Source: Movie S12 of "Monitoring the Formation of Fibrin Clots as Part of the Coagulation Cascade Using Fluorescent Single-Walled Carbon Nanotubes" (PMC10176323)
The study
The authors mix single-walled carbon nanotubes, coated with DPPE–PEG (a lipid–polymer that binds fibrinogen), with fibrinogen. They add thrombin, the enzyme that converts fibrinogen to fibrin, and track individual nanotubes by their near-infrared fluorescence. No cells are filmed.

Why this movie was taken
It is one of a series varying fibrinogen or thrombin concentration, in buffer or serum. Here a droplet on a microscope slide holds nanotubes (1 mg/L) and 0.2 mg/mL fibrinogen in 10% fetal bovine serum; thrombin (final 1.3 µg/mL) is added by hand a few seconds into filming, exact time not stated. There is no imposed flow. Single grey panel: brightness is nanotube near-infrared emission (beyond 900 nm, excited at 730 nm), 100x objective. Stated frame interval 200 ms, exposure 150 ms; printed clock 0 to 599 s. Scale bar 10 µm.

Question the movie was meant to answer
How do individual nanotubes move over the recording, and does their movement differ before and after thrombin is added?

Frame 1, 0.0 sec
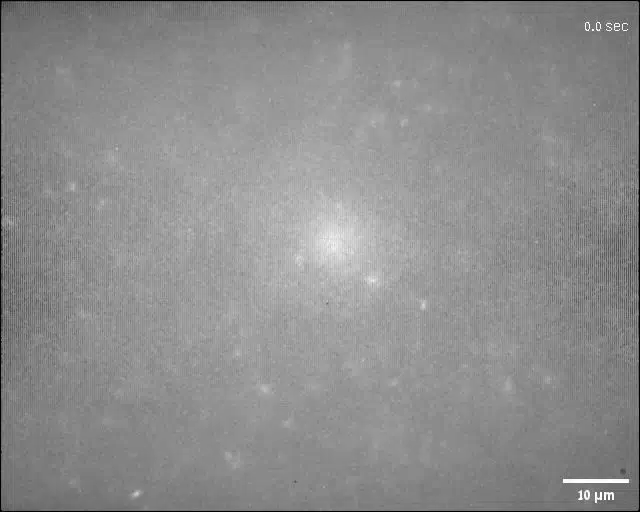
The droplet is still a liquid protein solution in which fibrinogen should be soluble, since thrombin is added only a few seconds into filming. In other work, thrombin clips the fibrinopeptides off fibrinogen, exposing knobs that fit into pockets on neighbouring molecules. The resulting fibrin monomers stack into half-staggered protofibrils, which bundle into fibres and branch into a gel. Fibrinogen at 0.2 mg/mL is roughly a tenth of its plasma level, so any network would probably be sparse and soft. Serum adds albumin, which may compete for the nanotube coating, and antithrombin, which can inhibit thrombin.

Fibrin itself is unlabelled here; only the nanotubes emit, so they act as probes. A free nanotube should diffuse by Brownian motion, while one bound to fibrin or caught in its mesh should become confined. Loss of motion would therefore report gelation, though sticking to the glass could mimic it.

The nanotubes are dispersed: a few sharp spots lie in the focal plane among many faint, blurred ones, as expected for particles spread through the droplet's depth. The broad central glow is probably an out-of-focus bright nanotube or cluster, or uneven excitation. A single frame cannot show mobility, so the next frames must provide the pre-thrombin baseline.

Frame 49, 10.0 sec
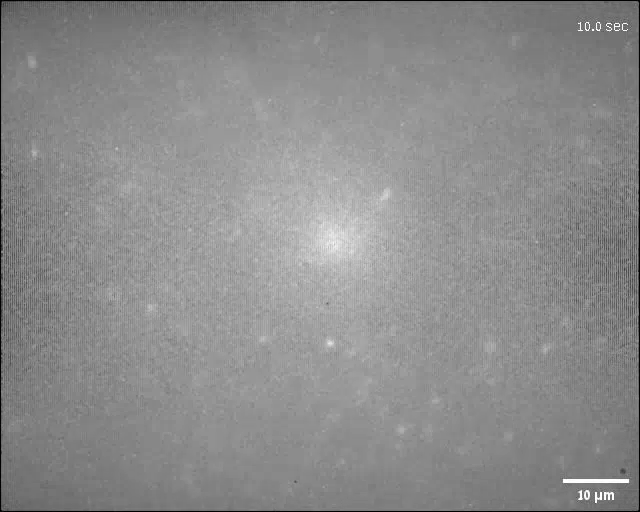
The nanotubes are still moving freely, so the droplet is behaving as a liquid with no sign of a fibrin mesh. None of the bright nanotubes at 0 s can be recognised at 10 s. Within the interval they sharpen, blur and vanish within a second or two, as expected when they diffuse through a focal layer only about a micrometre deep. Two nanotubes may be followed for about 1.5 s around 5–6 s, each shifting only 1–2 µm, which fits Brownian motion, although their identity is uncertain.

Thrombin may already have been added, but no common drift or jolt marks its arrival, so this interval is not a certain pre-thrombin baseline. Even if it is present, fibrinopeptide cleavage and protofibril growth probably need longer to build a network that could trap nanotubes.

The central glow stays unchanged while the nanotubes turn over, so it is probably uneven excitation rather than a nanotube cluster. A few unmoving pinpoints are probably camera pixels, not trapped nanotubes.

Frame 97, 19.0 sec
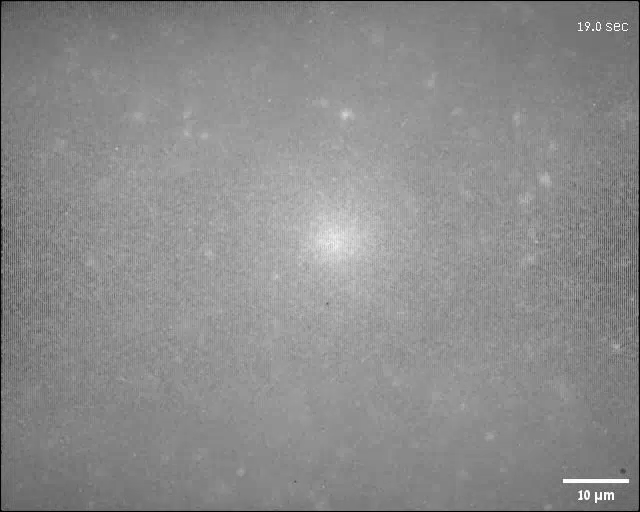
The droplet still behaves as a liquid, with no fibrin network holding the nanotubes. None of the sharp nanotubes at 10 s can be recognised at 19 s, and most are replaced within the roughly 1.6 s between sampled moments. One large, blurred particle, probably a nanotube or small bundle above or below focus, may be followed: it appears faintly at 13 s, is clear at 14 s, has shifted about 5 µm by 16 s and is gone by 18 s. If it is the same particle, that step is plausible for free diffusion and too large for confinement in a tight mesh.

Thrombin has probably not been added yet. A hand addition should jolt or dilute the droplet, but whole-field emission has stayed level within about 2% since the start and no common drift is evident. This interval therefore probably extends the baseline of intact, soluble fibrinogen, although a gentle addition outside the field cannot be excluded. A modest difference in speed would be missed, because individual nanotubes leave focus too quickly.

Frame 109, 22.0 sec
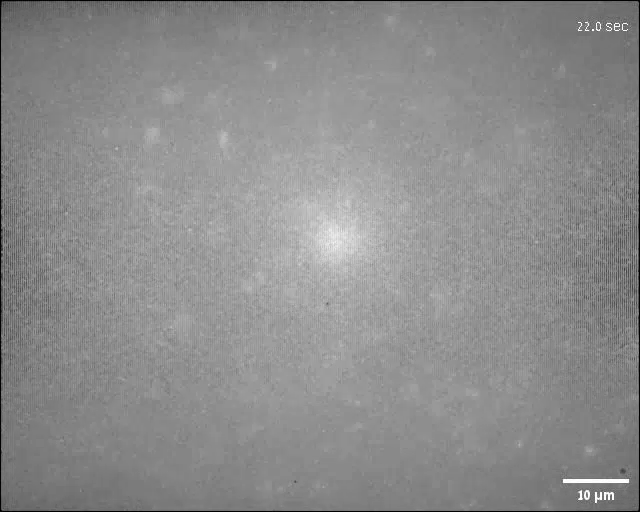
The nanotubes still diffuse freely, so no connected fibrin mesh is holding them 22 s into the recording. Nearly all the sharp nanotubes are replaced from one second to the next. The brightest nanotube above the central glow is an exception: it probably moves about 2.5 µm between 19 and 20 s. A dimmer, elongated spot lies within about 1 µm of that position at 21 s and is no longer clearly recognisable at 22 s. If all three are one nanotube, the first step fits free diffusion. The shorter second step is not evidence of trapping, since Brownian steps vary widely and the nanotube then seems to leave focus.

By 22 s several nanotubes look blurred or stretched, probably because they are out of focus or move during the 150 ms exposure. Emission across the field is still steady and nothing jolts the droplet, so thrombin has probably not yet arrived and the fibrinogen is probably still uncleaved. Motion alone could not tell that from a lag phase, because short unconnected protofibrils would barely hinder nanotubes.

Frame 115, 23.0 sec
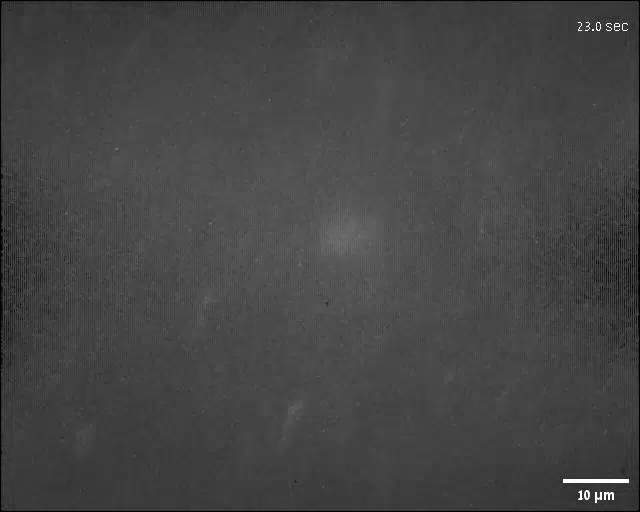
The droplet has probably just been disturbed by hand, most likely by the thrombin addition, and the nanotubes are now being carried by flow. Three nanotubes in the lower part of the field appear smeared, the clearest as a streak, roughly 5–9 µm long and tilted the same way. Brownian motion would give unrelated directions and only about a micrometre of blur in a 150 ms exposure, so the shared tilt points to liquid moving at around 30–60 µm/s. Flow this fast means no fibrin gel is holding the nanotubes.

Emission across the whole field roughly halves within a second, and the central glow dims and shifts by about 1.5 µm. That is too abrupt for fibrin assembly or nanotube binding; added liquid, a pipette tip blocking light or a deformed droplet surface is more likely. Four other movies of this series lose emission just as abruptly at 22–24 s, which supports reading it as the addition.

The interval before 23 s is therefore the probable untreated baseline. Fibrinopeptide cleavage would begin only as the enzyme mixes in.

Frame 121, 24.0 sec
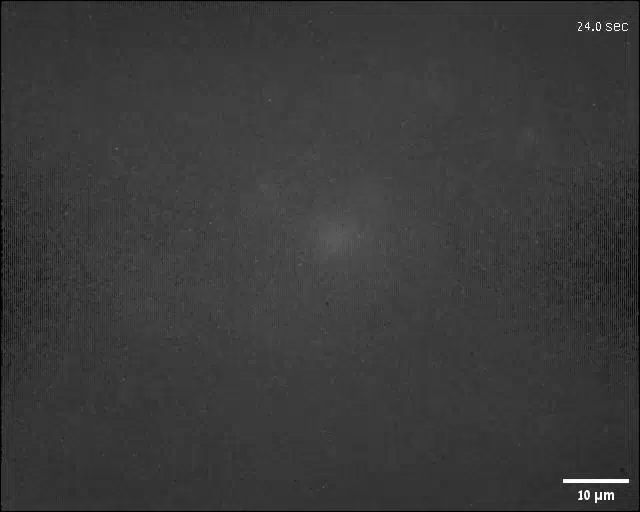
The droplet is probably still being disturbed by the thrombin addition, and the nanotubes can no longer be followed. The three smeared nanotubes at 23 s are gone. Only one or two faint, diffuse patches remain, probably nanotubes out of focus or smeared by flow during the exposure. Without streaks, neither the direction nor the persistence of the flow can be read from this moment.

Emission falls by a further sixth across the whole field, while the central glow dims and moves about 1 µm back toward its earlier place. Dilution by the added liquid, a moved droplet surface or a changed light path could explain this. Fibrin assembly would not be expected to clear nanotubes from view this quickly, so their loss is not evidence of clotting. The pinpoints that stay fixed through the disturbance strengthen the camera-pixel reading.

If thrombin has entered, stirring would spread it faster than diffusion alone, and fibrinopeptide cleavage could be starting unseen. Mobility after thrombin can be judged only when nanotubes return to focus.

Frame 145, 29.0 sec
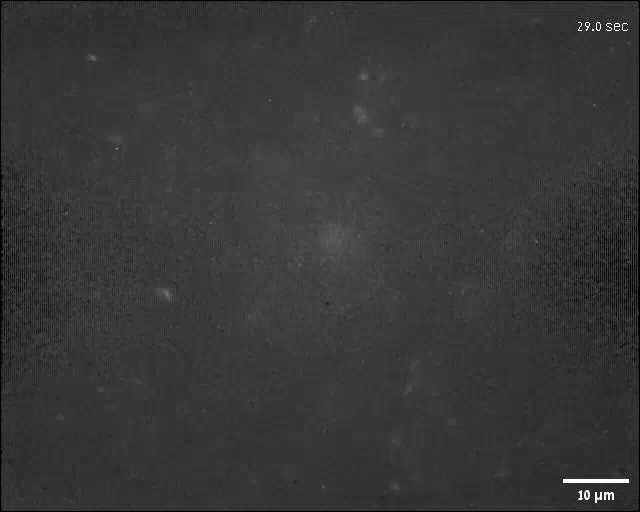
The nanotubes are back in focus and moving again through liquid, so the disturbance has largely settled and no fibrin mesh holds them yet. From 25 s most appear as compact spots rather than parallel streaks, which means the fast flow has subsided. Between 28 and 29 s, two neighbouring nanotubes above the central glow each shift about 2.4 µm in a similar direction, while one left of the glow shifts about 3 µm in another, if the identities hold. These steps resemble the baseline and suit diffusion, although slow local currents may remain.

The nanotube on the left may be traceable from 25 to 29 s, longer than most before, but different nanotubes passing through could give the same impression. This is not evidence of slowing.

Emission stays low, so a pipette tip briefly blocking light, suggested at 23 s, now looks less likely than dilution or a changed droplet shape. Thrombin is probably present and cleaving fibrinogen, with any protofibrils still too short or unconnected to confine nanotubes.

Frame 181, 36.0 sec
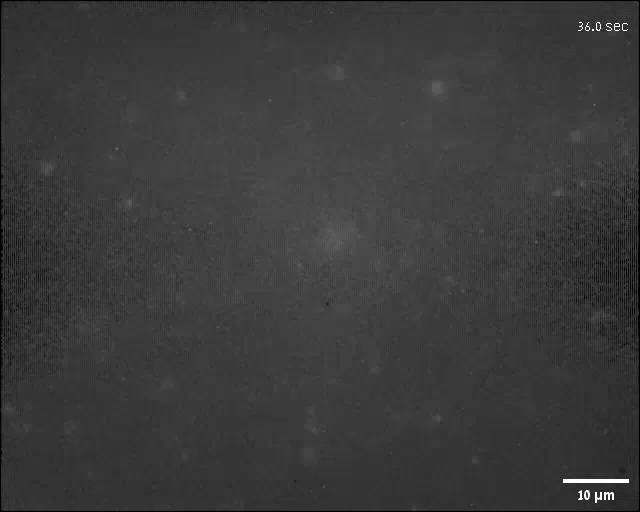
The droplet is still liquid about 13 s after the likely thrombin addition, and no fibrin mesh is confining the nanotubes. None of the sharp nanotubes at 29 s remains in place at 36 s, and most are replaced within about a second. One in the upper left moves roughly 2 µm per step from 29 to 31 s and may continue outward until 34 s. If it is one particle, that steady heading suggests a weak residual current on top of diffusion. Others probably move different ways: one near the right edge shifts about 1 µm between 34 and 35 s, and one at lower left about 2 µm. There is no shared direction across the field, so any remaining flow is slow or local.

These steps overlap the baseline range. Thrombin is probably generating fibrin monomers and short protofibrils, but unconnected ones would leave nanotubes mobile, and so would serum inhibition of the enzyme. Emission stays low, favouring a lasting change such as dilution or droplet shape.

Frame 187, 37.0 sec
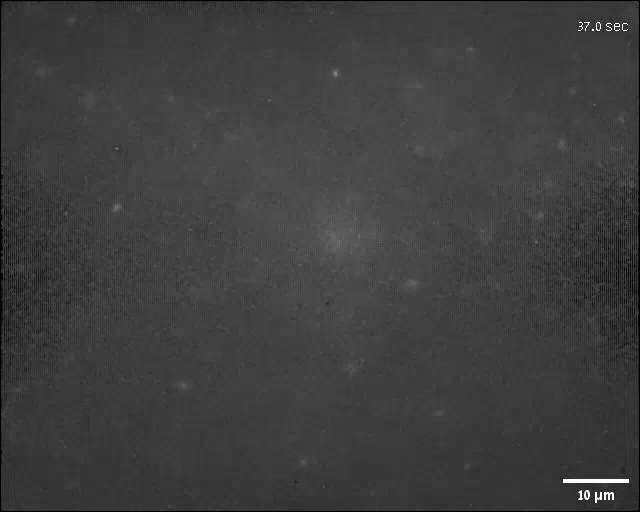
The droplet remains liquid about 14 s after the likely thrombin addition, with most nanotubes still diffusing and no sign of a fibrin mesh spanning the field. If the identities hold, a nanotube left of the central glow shifts about 2 µm one way, while another at lower left shifts about 2.4 µm the opposite way. These opposing steps suit Brownian motion better than a common current. The bright nanotube at upper right leaves focus altogether, and another appears just below and right of the glow.

One nanotube at top centre behaves differently: it stays within a few tenths of a micrometre sideways but changes from a blur to a sharp spot. It probably moved vertically into focus with a small sideways step by chance, although two particles crossing the same place would look alike. A single short step cannot show binding or trapping; if fibrin were holding it, it should stay there.

Thrombin is probably still producing monomers and short protofibrils unseen, but nothing here shows it.

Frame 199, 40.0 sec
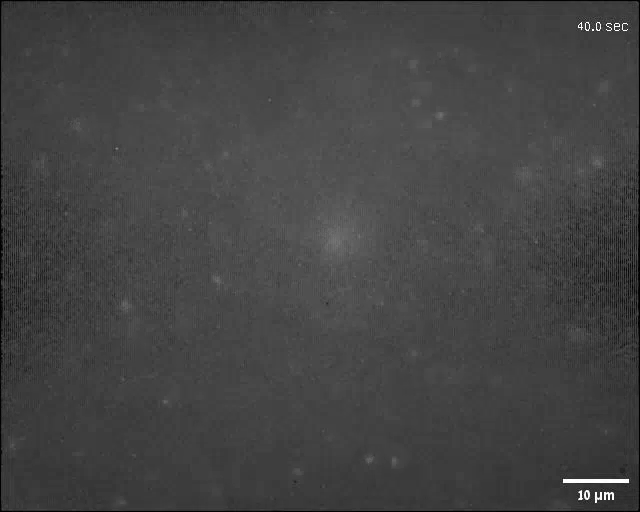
The droplet stays liquid about 17 s after the likely thrombin addition, and no fibrin mesh is confining the nanotubes. The sharp nanotube at top centre, which barely moved sideways between 36 and 37 s, has left its position by 40 s, so that short step was probably chance rather than trapping.

Other short steps are just as brief. A nanotube below the central glow shifts only about 1.3 µm from 38 to 39 s, then cannot be found nearby at 40 s. One near the right edge moves about 1.4 µm from 39 to 40 s, while another left of the glow probably moves about 4 µm in a different direction. This wide spread of steps, if the identities hold, suits Brownian motion in liquid and shows no current shared across the field.

Emission is now recovering, about 15% above its level at 36 s though still near half the baseline. The droplet or its distance from the focal plane is therefore probably still settling, which could bring different depths into view. Thrombin may be building short protofibrils, but these would hinder nanotubes little until they connect, and weak or serum-inhibited thrombin would look the same.

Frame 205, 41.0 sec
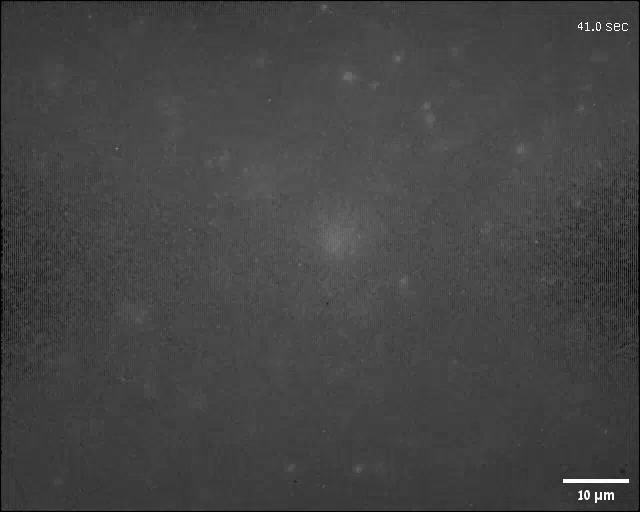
The droplet remains liquid about 18 s after the likely thrombin addition, and no fibrin mesh is holding the nanotubes. If the identities hold, three nanotubes along the lower edge all shift 1–2.5 µm toward the left, and the closest two nearly keep their spacing. A local current could be carrying them, but it is not shared across the field: a nanotube left of the central glow moves nearly 2 µm the opposite way while blurring, and a blurred one at upper right probably sharpens after moving about 3.5 µm upward.

Other sharp nanotubes leave focus and new ones enter, including one just below and right of the glow. Two at upper right now lie about 2 µm apart, possibly the pair that was about 4 µm apart at 40 s. A single close approach is not evidence that fibrin is bridging them.

Step sizes remain in the baseline range, so unconnected protofibrils and little active thrombin are still equally possible.

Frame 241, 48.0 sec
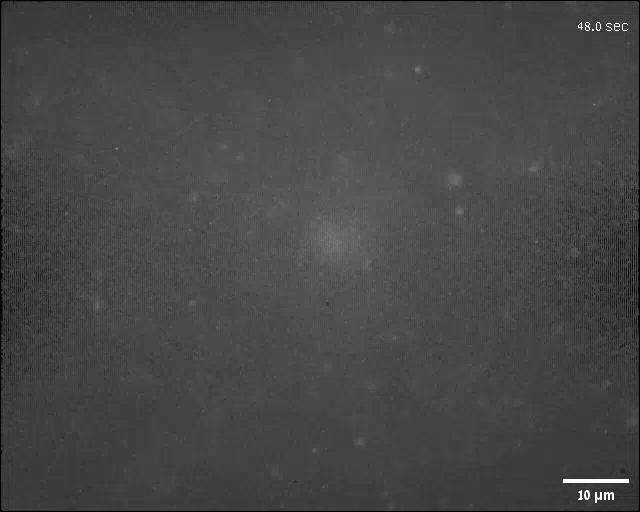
The first nanotubes are becoming held, about 20–25 s after the likely thrombin addition, while most of the droplet is still liquid. Near the top of the field, right of centre, a nanotube appears stretched at 43 s and then stays within about 0.5 µm from 44 to 48 s, sharpening to a compact spot. Two fainter ones, left of the central glow and at the lower edge, also keep to their places from about 44–46 s. Three sites at once make chance much less likely, because earlier nanotubes rarely stayed beyond a single step. They could be caught on growing fibrin clusters or have stuck to the glass.

Their appearance follows the rise in emission that levels off at about 43 s. A settling droplet could therefore have brought a layer of already fixed nanotubes into focus, so this moment need not be when they were caught.

Others remain mobile: the brightest one at right is gone by 46 s, and two new ones sit right of the glow at 48 s. One at far left slows for a few seconds but has probably moved again by 48 s. Fibrin is therefore not yet a field-wide mesh, and if it is responsible, the restraint is starting patchily.

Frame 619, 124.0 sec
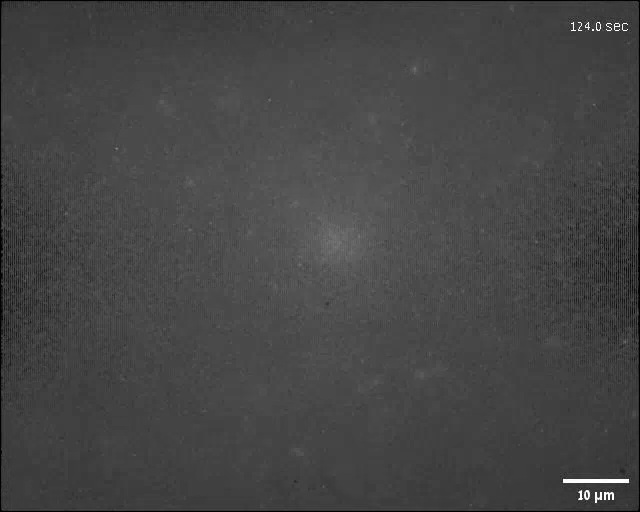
Restraint of the nanotubes spreads quickly between 48 and 124 s, while the droplet between them still behaves as a liquid. The three first-held nanotubes remain, near the top, left of the central glow and at the lower edge. Others join within seconds: two below and right of the glow and one at upper left persist from about 50–60 s, and a faint one at the far left soon after. About eleven sites are occupied by 75 s and about fourteen by 124 s, about 100 s after the likely thrombin addition. Free nanotubes still move about 2 µm in a second, so passing visitors cannot explain this.

Most held nanotubes jiggle by only a few tenths of a micrometre from second to second, although the brighter of the pair below and right of the glow jiggles about 0.5 µm. Several also creep together by roughly 0.5–2 µm toward the left before 100 s. Soft fibrin strands in a slowly moving network could do both, while attachment to the glass plus stage drift could mimic it.

Fewer free nanotubes are sharp at 124 s than at 48 s. Capture could contribute, but depletion from the focal layer would look the same. Any fibrin is still too sparse or patchy to trap them all.

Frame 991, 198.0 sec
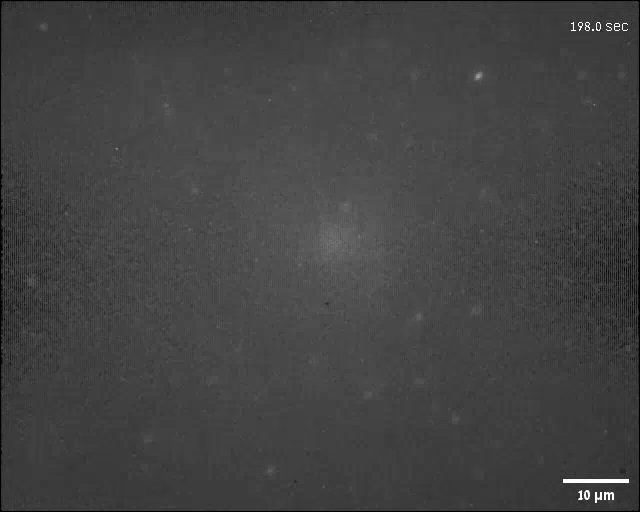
Held nanotubes now make up about half of those in sharp focus, about 175 s after the likely thrombin addition, although others still move freely. The nanotubes near the top, left of the central glow, at upper left, in the pair below and right of the glow and at the left and lower edges all keep their sites from 124 to 198 s. New ones join near the top centre, below the glow and at upper right. Growing fibrin clusters could be catching them, but gradual adsorption to the glass would also accumulate fixed particles.

Most held nanotubes creep together, by about 0.5–0.8 µm to the right and 0.2–0.9 µm downward, reversing the earlier leftward creep. A slowly shifting fibrin network or simple stage drift could do this.

The first-held nanotube near the top starts to blur while the lower-edge and left-of-glow ones sharpen. They probably shift differently relative to the focal plane, which is harder to explain if all lie on one flat glass surface.

The brightest nanotube at upper right probably sharpened from a blur at 186 s, so its confinement is untested. Other bright nanotubes, including one low in the field at 161 s, vanish by the next sample, so no mesh traps all of them.

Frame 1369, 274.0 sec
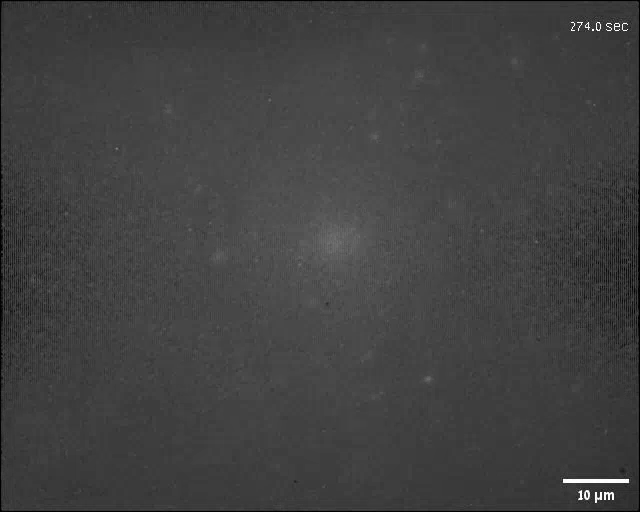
The held nanotubes now outnumber the free ones in sharp focus, about 250 s after the likely thrombin addition, but restraint is still patchy. Those at upper left, near the top, left of the central glow and in the pair below and right of it all keep their sites. Another near the top recurs in place throughout. In contrast, the bright upper-right nanotube at 198 s is gone by 211 s, so it was not held, and two at the right edge at 236 s vanish by 248 s. A sparse, partly connected fibrin network could leave such liquid gaps, particularly at this low fibrinogen concentration.

The held nanotubes at the left and lower edges persist throughout. The lower-edge one flickers between bright and nearly invisible within a second or two, including just around 274 s, so it has not detached. Tilting or vertical wobble on a flexible attachment would explain the flicker.

Most held nanotubes creep to the right, but unequally: about 0.9 µm at the lower edge, 0.5 µm near the top and only 0.1–0.2 µm at two other upper sites. A stage shift would move all of them alike, so part of the movement is probably their own, as in a deforming soft network or attachments with different slack. Glass attachment is not excluded.

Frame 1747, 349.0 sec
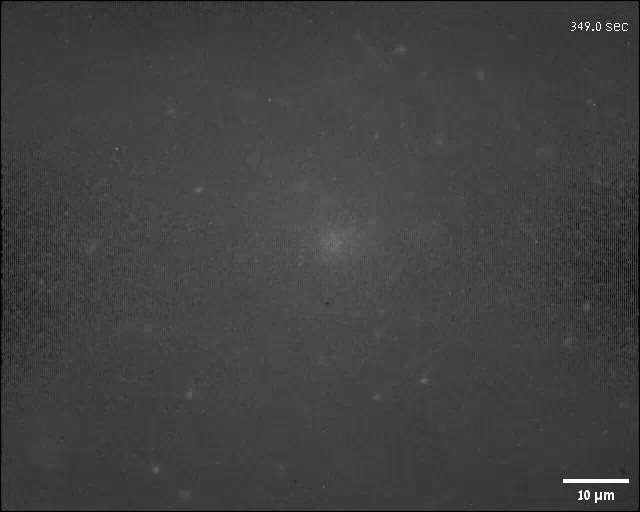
Two nanotube populations coexist about 325 s after the likely thrombin addition: about fifteen sites hold nanotubes, while others still move freely between them, so fibrin has not gelled the whole field. The nanotubes at upper left, near the top, left of the central glow and in the pair below and right of it stay within about 0.7 µm of their sites. Some dim and return in place: the near-top one is lost at 337 s and faintly back at 349 s. This suggests tilting or vertical wobble on a flexible attachment.

The lower-edge nanotube is still at its site and flickering. In contrast, three bright nanotubes at 324 s have left by 337 s, and several new ones are sharp at 349 s. One at lower left, close to a faint earlier spot, brightens at about 345 s.

The number of held sites has barely grown since about 135 s, so the early burst of restraint has slowed greatly. Fibrin growth may be limited by low fibrinogen or serum inhibition of thrombin. The shared creep also slows, to about 0.5 µm or less at most sites. A network that has finished settling would explain that, but so would nanotubes on glass beside mobile ones in liquid.

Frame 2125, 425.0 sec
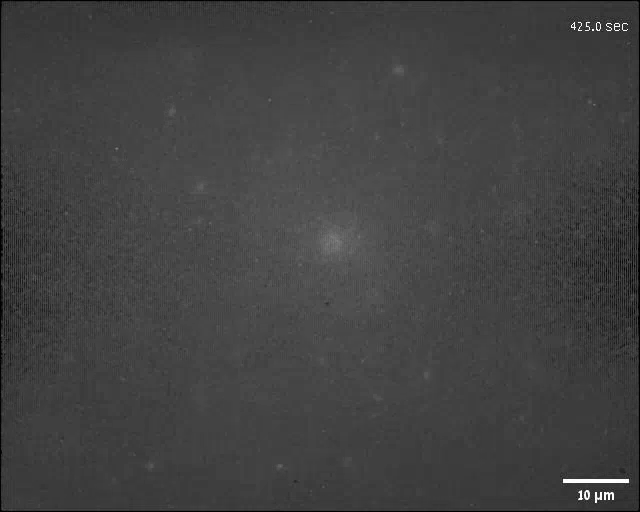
The mixed state persists about 400 s after the likely thrombin addition: fibrin has not gelled the field, but the held nanotubes stay held. Those at upper left, left of the central glow and at two sites near the top remain within about 0.5 µm, while one along the lower edge dims and returns at the same place. The first nanotube to be held, near the top, fades to a faint blur after about 395 s. It may have tilted or moved out of focus, since no matching sharp spot leaves its site.

The brighter nanotube of the pair below and right of the glow wanders over about 1 µm, against 0.3–0.5 µm for the steadiest neighbours. The lower-left nanotube hops about 1 µm sideways near 410 s while others hold still. Steady neighbours rule out stage drift for both movements. Longer, softer fibrin tethers could allow them, while the tightly fixed nanotubes could be attached to stiffer fibrin or directly to glass.

A few fainter nanotubes also become persistent, so the occupied sites rise slightly, to roughly seventeen or more. Bright nanotubes at 374 and 387 s disappear by the next sample, so liquid gaps remain.

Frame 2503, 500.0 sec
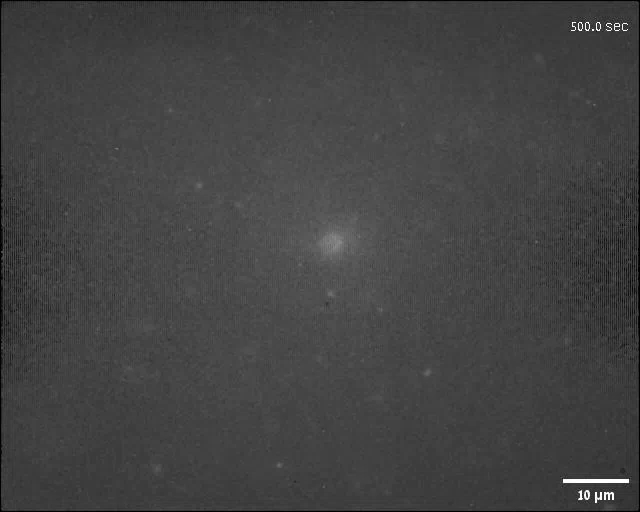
The held and free nanotubes still coexist about 475 s after the likely thrombin addition, so the droplet has not become a fibrin gel that traps everything. The held nanotubes at upper left, left of the central glow and at two near-top sites return within about 0.6 µm, although most brighten and dim, consistent with tilting or vertical wobble. A faint nanotube below the glow also recurs in place until 488 s but is not clear at 500 s.

The brighter nanotube below and right of the glow still jiggles by about 0.4 µm, two to three times as much as most neighbours and no less than before. This keeps the longer, softer tether plausible. The lower-left nanotube is about 1 µm from its position at 425 s in most later samples while its neighbours hold still, so its attachment probably has some slack. Soft fibrin strands or loose glass attachment could allow this.

Free nanotubes still turn over: the bright near-top one at 425 s is gone from its place by 437 s, and another appears below the glow at 500 s. Those that can be linked still step about 2 µm in a second. Restraint has persisted without clearly spreading.

